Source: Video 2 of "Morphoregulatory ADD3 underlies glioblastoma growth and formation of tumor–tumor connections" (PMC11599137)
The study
The authors examine the shapes of human glioblastoma stem cells and test what ADD3 (adducin-γ, an actin-associated protein) does in them, by overexpressing it or knocking it out in cultured cells.

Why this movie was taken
It belongs to the live imaging of cell shape between divisions (interphase). The cells are Onda-11, a human glioblastoma line grown in serum-free stem-cell medium on laminin. They were transfected with GFP plus an ADD3-overexpressing plasmid; a separate movie shows a control cell given GFP and an empty vector. The caption classes the filmed cell as circular multipolar, meaning small and rounded with many short protrusions. Green is GFP, used to show cell shape; ADD3 itself is not labelled. Single panel. Imaging began 48 h after transfection on a confocal microscope (20X), with z-stacks of 18–20 µm shown as maximum projections, one every 30–40 min. The clock is hh:mm:ss and runs from 00:00:00 to about 47:40:00. Scale bar 50 µm.

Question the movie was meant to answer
Does a cell overexpressing ADD3 keep or change its shape over time, and if it changes, how and when?

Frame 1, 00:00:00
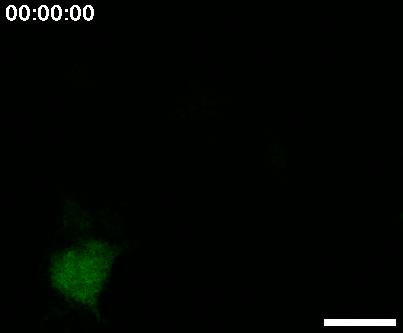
A human glioblastoma stem-like cell is attached to laminin, which its integrins can grip, and its outline is set by a balance between cortical actin and myosin tension, which rounds it, and actin- and microtubule-based extension, which pushes out processes. Adducins such as ADD3 are known from other work to cap actin filament ends and to link actin to the spectrin network under the membrane, so extra ADD3 could plausibly change how readily protrusions form and persist. GFP fills the cytoplasm and so reports the cell's shape; it shows neither ADD3 nor actin, and the ADD3 level in this cell has to be inferred from co-transfection. The experiment asks whether the cell holds its shape through two days of interphase.

At the start, two days after transfection, the cell is compact and unpolarised: its body is roughly 40 µm across, angular rather than smoothly round, with short tapering points at two corners and no dominant long process. It is therefore spread and adherent, not rounded for mitosis. Very faint signal beside the body could be thin lamella or a weakly expressing neighbour. GFP is dim, so fine protrusions may go undetected, and the count of processes here is a minimum.

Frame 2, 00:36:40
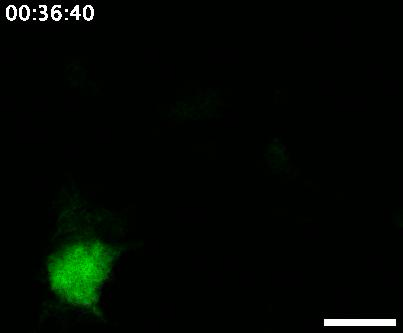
The cell holds its compact, spread shape over these 37 minutes: the angular body stays in place with nearly the same outline, so adhesion and cortical tension appear close to balance, with no sign of mitotic rounding or of one process becoming dominant. GFP is much brighter, but the faint neighbours brighten too. Focus or detection therefore probably accounts for most of the rise, since GFP synthesis would be unlikely to increase the signal this much in half an hour.

The stronger signal shows the cell's periphery better. The two corner points continue as thin processes, one reaching about 20 µm from the body, and weak strands lie along the opposite lower edge. These fit the multipolar class, though they may have been present but undetected before. The faint patch beside the body is now a broad, streaked fan reaching about 45 µm. It could be thin lamella, which holds little cytoplasm and so little GFP, or a dim neighbour; its growth cannot be separated from better detection.

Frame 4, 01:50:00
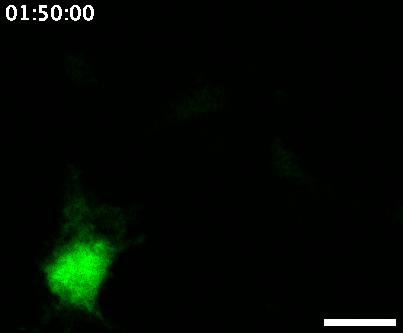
The cell keeps its body anchored while its periphery stays active, and it now probably has one process longer than the rest. The faint fan has sharpened into a tapering extension that reaches about 50 µm from the body, with a dimmer, broader lobe beside it. GFP now runs without a gap from the body into the base of this extension. This favours a process of this cell over a dim neighbour, though an overlapping cell is not excluded.

The tip lies only a few micrometres beyond its earlier faint limit, so the main change is more GFP along the extension, not clear elongation. Cytoplasm may be entering and thickening a thin lamella, but the body and neighbours also brighten somewhat, so better detection contributes.

The short corner processes persist, and the lower one looks thicker midway through the interval, then thin again. Such local remodelling probably reflects actin turnover and changing adhesion. The cell remains multipolar, and its body neither rounds up nor moves toward the long process.

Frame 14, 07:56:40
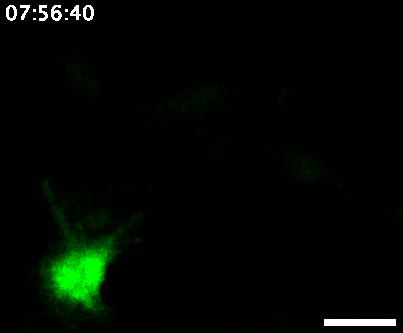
The cell is rebuilding its protrusions while its body stays put: a broad extension gives way to a thin, straight process, and a second arm develops. Over the first three hours the extension frays into strands and its old tip fades, while a strand to one side persists. By about 06:00 that strand is the main process, and it ends about 43 µm from the body. Probably the lamella between adhesions withdrew as actin was disassembled, leaving a bundled core, perhaps with microtubules. GFP continuous into it strengthens the case that it belongs to this cell.

The second arm is distinct from about 03:00 and reaches about 30 µm. The inward-curved margin below it suggests cortical tension pulling between adhesion sites. Inside the body, GFP concentrates into two bright areas, probably reflecting thickness or nuclear position; this is not evidence of division.

The faint lobe persists between the moving processes, so it may be a dim neighbour after all. Another dim neighbour shifts roughly 15 µm late on, showing that nearby cells can migrate while this one remains anchored and multipolar.

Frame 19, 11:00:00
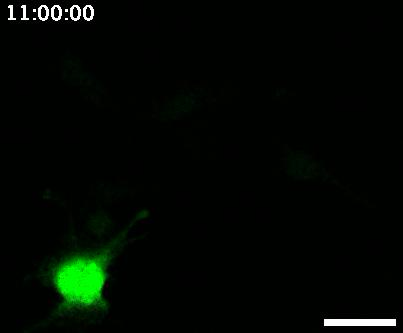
The cell draws its cytoplasm into a rounder, thicker body while shifting its protrusions from one arm to another. Over three hours the angular body becomes nearly circular, about 35 µm across, and its two bright areas merge. The neighbours do not brighten, so GFP is probably concentrating as the body thickens, consistent with rising cortical tension or loosening adhesion at the margin. Mitotic rounding is usually faster, and no division is seen, but entry into mitosis cannot be excluded.

The former main process kinks, its tip draws back about 10 µm, and its shaft thins almost to invisibility, as if adhesion or cytoskeletal support were failing. The second arm keeps its tip in place, now about 40 µm from the body, and acquires a GFP-filled bulb there, probably cytoplasm pooled at an adhesive end or a stalled growth-cone-like tip. A faint strand also reaches out from the lower margin, so the cell remains multipolar.

The lobe between the arms is now a stationary, rounded patch, strengthening the dim-neighbour reading.

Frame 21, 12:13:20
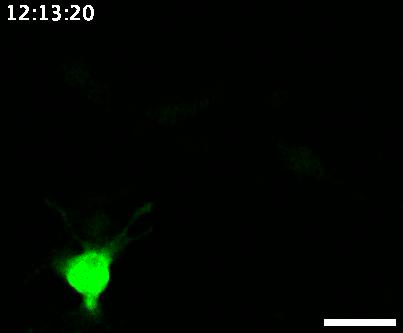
The cell shifts its body toward its two arms while gathering the opposite margin into a tail. The body moves about 7 µm, mostly in the first 37 minutes, and shrinks to about 30 µm across. The faint patch between the arms stays put, so stage drift is unlikely. The broad lower skirt narrows to a short, GFP-filled stalk and its faint side strand disappears. This fits actomyosin contraction as adhesions there let go, with the arms perhaps providing traction; neither force is visible.

The second arm keeps its fork, and its tip advances roughly 7 µm. Its bulb disappears midway and then returns, so cytoplasm there is mobile and the tip was not permanently stalled. The former main process regains continuous GFP with its tip nearly in place, which weakens my earlier suggestion that its support was failing.

The cell is rounder yet still multipolar. Its retained arms and slow change favour interphase remodelling over mitotic rounding.

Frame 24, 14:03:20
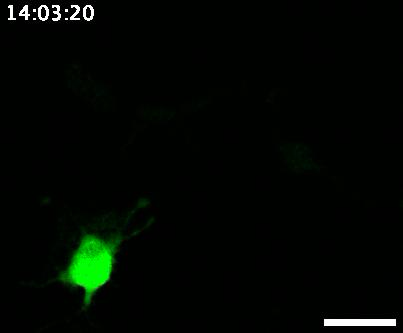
The cell keeps edging toward its arms and redistributes cytoplasm among its processes. The body's leading margin advances about 11 µm and its rear about 4 µm, so the rounded body becomes a 37 by 28 µm oval. The tail thins as the body pulls away, consistent with a lasting rear adhesion under tension. The dimmer zone at the leading end probably marks thinner cytoplasm or the nucleus.

The former main process loses visible GFP along its shaft by 12:50, yet a spot stays at its old tip. An adherent tip joined by a very thin shaft, or a fragment left behind, would both fit. The side process already spanned its full reach faintly; it fills by 13:26, then dims, so this is more likely cytoplasm moving than growth. In the forked arm, the lower branch brightens while the upper thins behind a terminal bulb.

The patch between the arms spreads into a diffuse haze as the body reaches it. It stays about as dim as the separate neighbours, so a weakly expressing cell that flattens or is overlapped remains likelier than this cell's thin lamella, although GFP alone cannot exclude the latter.

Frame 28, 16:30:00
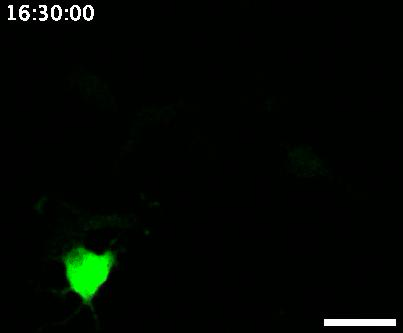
The cell reverses its drift: it loses its visible connection to the forked arm and settles back toward its tail. GFP still fills the arm's shafts at 14:40, but they fade to isolated tip spots by 15:53. The body's retreat of about 6–8 µm comes mostly after 15:16. This order fits weakened traction on the arm side, letting tail tension pull the body back, though force is not visible. The arm side ends as a concave margin between two corners.

The tail branches transiently, then tapers into thin strands; one follows a faint earlier track, so adhesion there probably persisted. The older arm's tip spot remains and elongates, while one fork tip shifts toward the body. Very thin tethers could remain, but shed fragments are also possible.

A dark gap opens between much of the haze and the body: either the lamella is parting or the haze is a separate cell. The cell stays compact and multipolar through this protrusion turnover.

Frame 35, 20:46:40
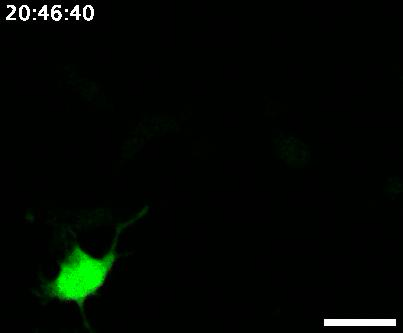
The cell re-establishes its link to the forked arm and is first drawn toward it, then spreads and moves the opposite way. By 17:06 a straight process about 35 µm long runs from the body corner toward the old tips, and the body's dense centre has moved about 5 µm armward. Regrowth at about 1 µm/min is possible, but the return to the same place suggests that a thin tether had survived and refilled with cytoplasm; the shed-fragment reading is now less likely for this arm. GFP then dims distally and pools in a shorter, thicker shaft by 20:10. It next reaches almost the old tip again, around a kink that may mark an adhesion.

From 18:20 the lower flank opposite the arm widens into a frayed, thin margin, probably new actin-driven lamella, while the tail settles into one strand. The body shifts about 11 µm that way and becomes more angular, with deep concave edges between its anchored corners. The reversal fits changing traction on the two sides, though force is not visible.

The older arm's tip spot has moved about 12 µm, which fits a detached or separate structure better than a fixed adhesion. The cell remains multipolar, with no division.

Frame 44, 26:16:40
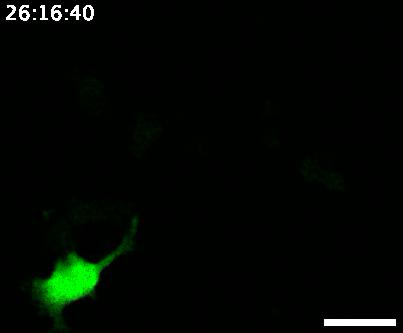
The cell replaces one branch of its forked arm and follows the new margin on its far side, keeping a single strong process behind it. By 22:00 a thicker branch fills with GFP at the arm's base while the older branch thins. The junction between them then moves outward until, by 24:26, one curved process remains. Probably the two shafts zippered together or cytoplasm shifted into the newer one; the kink may mark the old branch point. The arm's tip ends about 11 µm closer to its former body position, so its adhesion slipped or was replaced.

On the opposite flank, the frayed margin fills and advances roughly 10 µm, and the body follows by about 8 µm. The tail's base shifts the same way and broadens. This fits actin-driven spreading with renewed adhesion, so the arm now trails.

The haze and its nearby spot shift together away from the body, favouring a separate neighbour over this cell's lamella. The cell stays compact and multipolar, without division.

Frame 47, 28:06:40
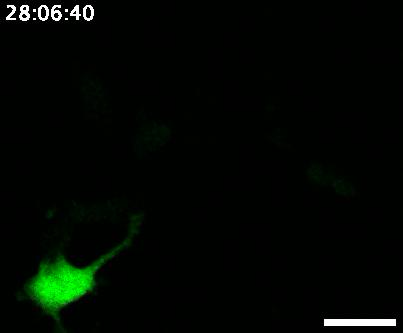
The cell keeps moving away from its long arm, filling the margin it had spread ahead of itself. Its body advances about 7 µm, mostly between 26:53 and 27:30, while the faint leading edge gains only a few micrometres. The body is thus catching up with existing lamella more than extending new membrane, consistent with actomyosin contraction behind an adherent front.

The arm lengthens by roughly 5 µm as its base leaves with the body and its tip stays in place or reaches slightly outward. It straightens during the body's quickest shift, then bends again near the old kink, while the tip widens. This fits a tether pulled taut and then partly slackened, perhaps around an adhesion, though a change of distal branch could look similar. The tail narrows from a broad base to a thin strand, probably as adhesions beside it release.

Concave edges still join anchored corners, so the cell remains compact and multipolar, without rounding or dividing.

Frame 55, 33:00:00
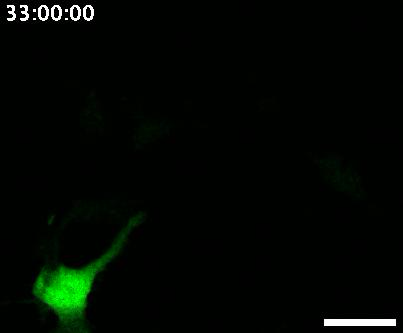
The cell halts its advance and puts its cytoplasm into two thick processes, so it becomes less compact. The tail, a thin strand at 28:06, widens into a trunk roughly 15–20 µm across, mostly between 28:43 and 30:33, and runs out of the field, so its length is unknown. Probably new actin-driven lamella spread around the tail's adhesions and cytoplasm flowed in, since the neighbours do not brighten.

The arm's tip stays within a few micrometres while its shaft goes on bending and straightening, then thickens toward the body. This suggests a distal adhesion that holds, and refilling rather than elongation.

The flank that had led first shows a thin strand, which at 28:43 already runs about 19 µm beyond the margin to the edge of the field. Only afterwards does the margin draw in by about 4 µm, so the earlier migration did not persist. This order fits a fine process or refilled tether better than a retraction fibre left by the withdrawal. From about 30:33 a GFP-poor pocket opens in this flank, where the haze meets it; a fold or gap in the lamella, a vacuole, or an indentation by an overlapping neighbour would all fit.

Faint streaks still join the haze to the body, as before, and the haze stays as dim as the separate neighbours, so a neighbour touching this cell remains likelier than its own lamella. The cell remains multipolar, without mitotic rounding.

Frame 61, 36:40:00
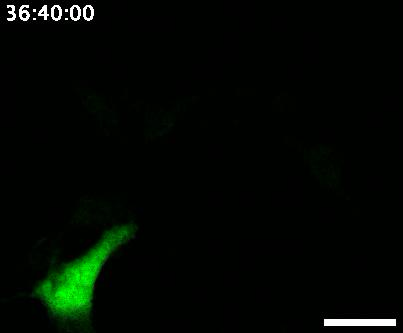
The cell moves cytoplasm into its long arm, turning a compact body with a thin process into a wedge with one dominant thick process. The shaft is pinched and kinked at 34:13. From 34:50 it straightens and fills from the body outward, reaching about 13 µm wide near the end, roughly half again its earlier width. The cell's GFP-weighted centre moves about 7 µm armward.

The tip draws back about 10 µm over the same hours, so this is not elongation. Shortening of the arm, pushing of cytoplasm by body contraction, or both could thicken it; neither force is visible. The distal attachment that had held until now therefore slips or is replaced.

The tail trunk dims and broadens, probably thinning as cytoplasm shifts armward. The GFP-poor pocket narrows behind its bright rim around 36:03 but is still there at 36:40 as a notch, about a third as bright as the body beside it. It is thus a lasting feature of this flank, and a folded margin, an indentation or a vacuole remain possible. A thin strand still anchors that corner, so the cell remains multipolar but is less circular and more polarised, without mitotic rounding.

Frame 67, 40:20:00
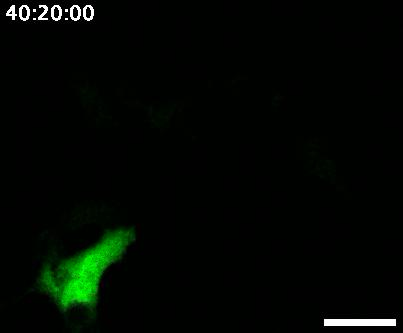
The cell is pulling out of its tail and gathering its cytoplasm into the body and the arm, so it polarises further. The tail trunk, already dim, empties. From about 38:30 the body's rear edge arches inward, and by 39:43 only narrow strands flank a GFP-poor gap roughly 15 µm wide. Probably the thin lamella withdrew between two lasting adhesions, as cortical tension drew the free edge into an arc. A faint rim now seems to enclose the gap, so a hole in the lamella or a vacuole is also possible.

The body's bright centre shifts about 8–10 µm armward, while the arm widens to roughly 17 µm. Its tip frays briefly near 37:53 but stays within a few micrometres. The earlier tip slippage has therefore paused, and cytoplasmic inflow explains the thickening better than arm shortening.

The flank pocket deepens behind its bright rim until 37:53, then becomes shallower but persists. Its changing depth fits a lasting fold, gap or indentation in this margin better than a stable vacuole, though GFP cannot decide. No mitotic rounding is visible.

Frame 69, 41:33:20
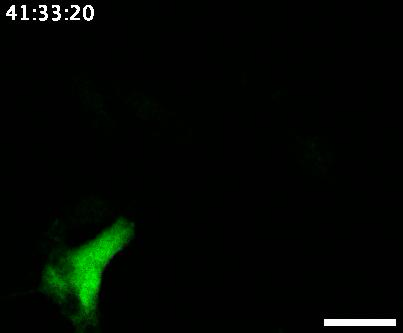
The cell stops emptying its tail and channels cytoplasm into one of the two strands beside the gap, so a thick axis now runs from arm tip to tail. The bright rear of the body narrows from about 25 to 14 µm and extends down the strand farther from the flank, which brightens and broadens over the gap's former place. The withdrawal from the tail was therefore temporary: that attachment survived and is refilling. The neighbours do not brighten, so cytoplasmic flow is likelier than better detection.

The opposite flank dims and is increasingly set apart from the axis by GFP-poor zones, probably thinned lamella as its cytoplasm drains inward. Its corner and thin fibre hold, so adhesion there outlasts the loss of volume. The gap shrinks and shifts about 11 µm toward the flank, still flanked by GFP-filled cytoplasm, so it was not simply a bay between two fixed strands.

The arm's tip reshapes, gaining about 6 µm on one side while its other edge stays fixed, consistent with local actin-driven protrusion. The cell is now more elongated than circular, and no mitotic rounding is visible.

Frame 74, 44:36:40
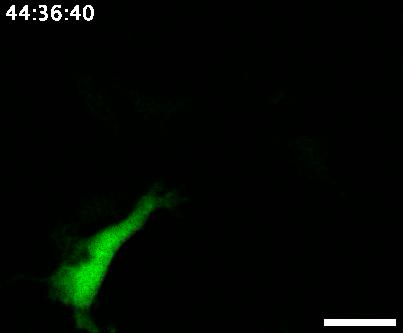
The cell now truly elongates its arm, rather than only filling it: the dense shaft ends about 25 µm farther out, and its distal part narrows from roughly 17 to 9 µm. The blunt tip first tapers and advances until 42:46, then rounds up and nearly pauses. By 44:36 it has opened into two faint, frayed lobes, one reaching about 24 µm beyond the 44:00 tip. That pace, near 0.7 µm/min, suits actin-driven protrusion of a growth-cone-like end, with existing cytoplasm drawn forward; refilling of an undetected thin lamella could contribute.

The flank refills mainly between 43:23 and 44:00, so its drainage was temporary, and its corner fibre still holds. A GFP-poor notch persists between flank and arm. The gap beside the tail disappears by 43:23, probably as the flanking strands merge or one detaches, leaving a narrow-necked stalk; the thick axis into the tail was therefore short-lived. The cell is now clearly polarised and elongated, without mitotic rounding.

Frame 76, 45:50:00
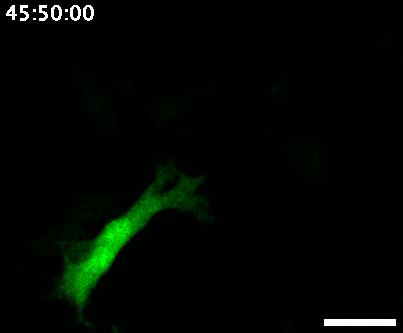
The cell turns the frayed end of its arm into a branched leading front and moves its cytoplasm in behind. Both lobes advance roughly 20 µm, more than half of it by 45:13. They then gain GFP and splay sideways, with a third point appearing, while a small gap remains between the main branches. Fast outgrowth followed by filling fits actin-driven protrusion that finds adhesion at several points, which argues against simple refilling of an undetected lamella.

The shaft behind the fork widens again, and the centre of the dense cytoplasm shifts about 12 µm armward as two adjoining swellings. One of these could hold the nucleus, but GFP cannot show that. The rear dims and narrows, the tail stalk thins to a strand and the corner fibre fades, consistent with drainage and weakening rear adhesions. The outer rear margin barely moves, although the trailing edge of the dense cytoplasm comes forward about 7 µm, so the cell is stretching and hauling its contents forward without yet moving as a whole. The flank's recent refilling was therefore brief, and the cell is now an elongated, front–rear polarised cell.

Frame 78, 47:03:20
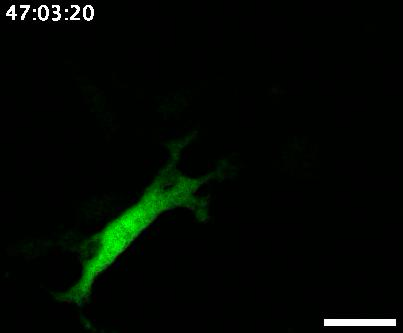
The cell keeps moving its dense cytoplasm forward behind a branching front, at about the pace of the previous 73 minutes. The two upper branches keep growing, each reaching about 25 µm farther over 73 minutes, or roughly 0.35 µm/min, and one ends in a small splayed fan like a growth-cone tip. The third point instead draws back about 8 µm and rounds into a knob, so its adhesion probably failed while the others held. Cytoplasm fills in behind them and shrinks the gap at the fork.

The two bright swellings blend into one spindle whose centre shifts about 13 µm armward. The broad rear narrows to a stalk about 8 µm wide, yet its splayed foot stays in place, consistent with traction at the front and contraction against a lasting rear adhesion; neither force is visible. The tail strand fades almost to background where it meets this foot and may be a retraction fibre. The flank thins to a rim around its recurrent GFP-poor pocket. The cell is elongated and polarised, without mitotic rounding.

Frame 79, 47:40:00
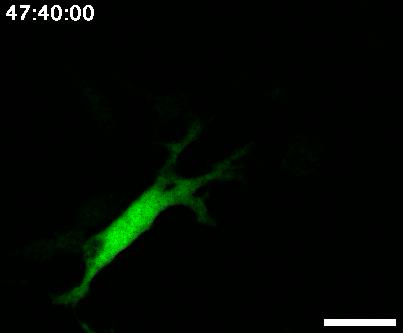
The cell goes on hauling its contents toward the branching front. The dense cytoplasm's centre shifts roughly 8 µm armward and now ends abruptly just behind the fork, while the rear stalk thins by about a third. Its foot still holds, so contraction against a lasting rear adhesion remains the likely explanation. Ahead, the splayed fan resolves into a straighter point about 17 µm farther out, and the other main branch gains about 9 µm. The knob re-extends into a tapered tip, so its earlier withdrawal was a temporary retraction rather than a lasting loss of adhesion. The fork gap and flank pocket persist.

Over the whole movie, this cell does change shape in interphase. It stays mostly compact and multipolar for about 33 hours, repeatedly rebuilding its processes, then polarises and elongates without dividing. One GFP-filled cell cannot show whether ADD3 caused this; that needs the control cells and a measure of ADD3 level.

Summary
Adhesion to laminin, cortical tension and cytoskeletal extension probably set this glioblastoma cell's shape together; GFP shows only the resulting form. For about 33 h the cell stays mostly compact and multipolar while its protrusions turn over. It fills and loses arms, thickens into a rounder body by 11:00–12:13, edges toward its arms until 14:03, then drifts back by 16:30. From 18:20 to 28:06 it spreads and moves about 25 µm the opposite way, trailing one arm, but does not sustain that direction. The faint haze beside it is probably one or more dim neighbours: it is as dim as the separate cells and stays behind when this cell leaves.

After 33:00, cytoplasm fills the arm, making the cell a wedge by 36:40 and a thick axis by 41:33. The arm elongates from about 42 h and branches from 44:36. By 47:40 the dense cytoplasm has moved up behind the branches, while a thin rear stalk keeps its foot attached. This fits front traction and rear contraction, though neither force was measured. No mitotic rounding or division is visible.

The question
The cell changes shape, late and without dividing. It remains broadly circular multipolar, despite angular phases, for about 33 h (00:00, 12:13, 26:16). It then becomes a wedge (36:40), an elongated axis (41:33) and finally a polarised cell with a branched front, spanning roughly 175 µm (47:40). Its fitted length-to-width ratio rises from about 1.2–1.4 near 33 h to 2.5 at 36:40 and 4.8 at 47:40. Thickening of an existing arm comes first; clear elongation follows at 42–45 h and branching at 44:36–47:40. The file runs on to 54:23, with the cell still elongated and undivided.

The movie answers whether, how and when this cell changes clearly, but the effect of ADD3 only partly. In the control movie (Video 1) the cells mostly keep compact bodies with thin processes between divisions, and several round up and divide. Around 53–55 h a broad process about 50 µm long forms there, but it is gone by about 57 h. Another ADD3 cell (Video 4) keeps several processes and rounds for mitosis near 36 h without becoming so thin an axis. The contrast therefore fits an ADD3 effect on lasting elongation, but it rests on a few cells and unlabelled ADD3. Other work points both ways: γ-adducin is linked to neurite outgrowth, yet loss of ADD1 or ADD3 increases lung cancer cell migration (PMC5976920). Dim early GFP may also hide fine processes.

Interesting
1. Processes return to old sites: the forked arm fades by 15:53 and reappears toward its former tips by 17:06, and the body shifts about 5 µm toward it. Surviving tethers or adhesive tracks could give the cell spatial memory. Confidence is moderate; membrane and paxillin reporters would separate refilling from regrowth.

2. The arm fills and widens (34:50–40:20) before it elongates and branches (after 42 h). Cytoplasmic or microtubule loading might prepare outgrowth. The order is fairly certain, causation is not. Actin and microtubule reporters, with local myosin or microtubule inhibition in many cells, could test it.

3. A GFP-poor pocket opens at the flank near 30:33, deepens and narrows without closing until at least 42 h, and a rimmed pocket is still there at 47:40. It lies where a dim neighbour meets the cell, so it could be an indentation, a lamellar fold or gap, or a vacuole from macropinocytosis, which would suggest membrane remodelling. A rounder void appears in a daughter cell of Video 4. Confidence in its identity is low, and it may not be one continuous structure. Membrane dye, fluorescent dextran and finer z-stacks would distinguish these.

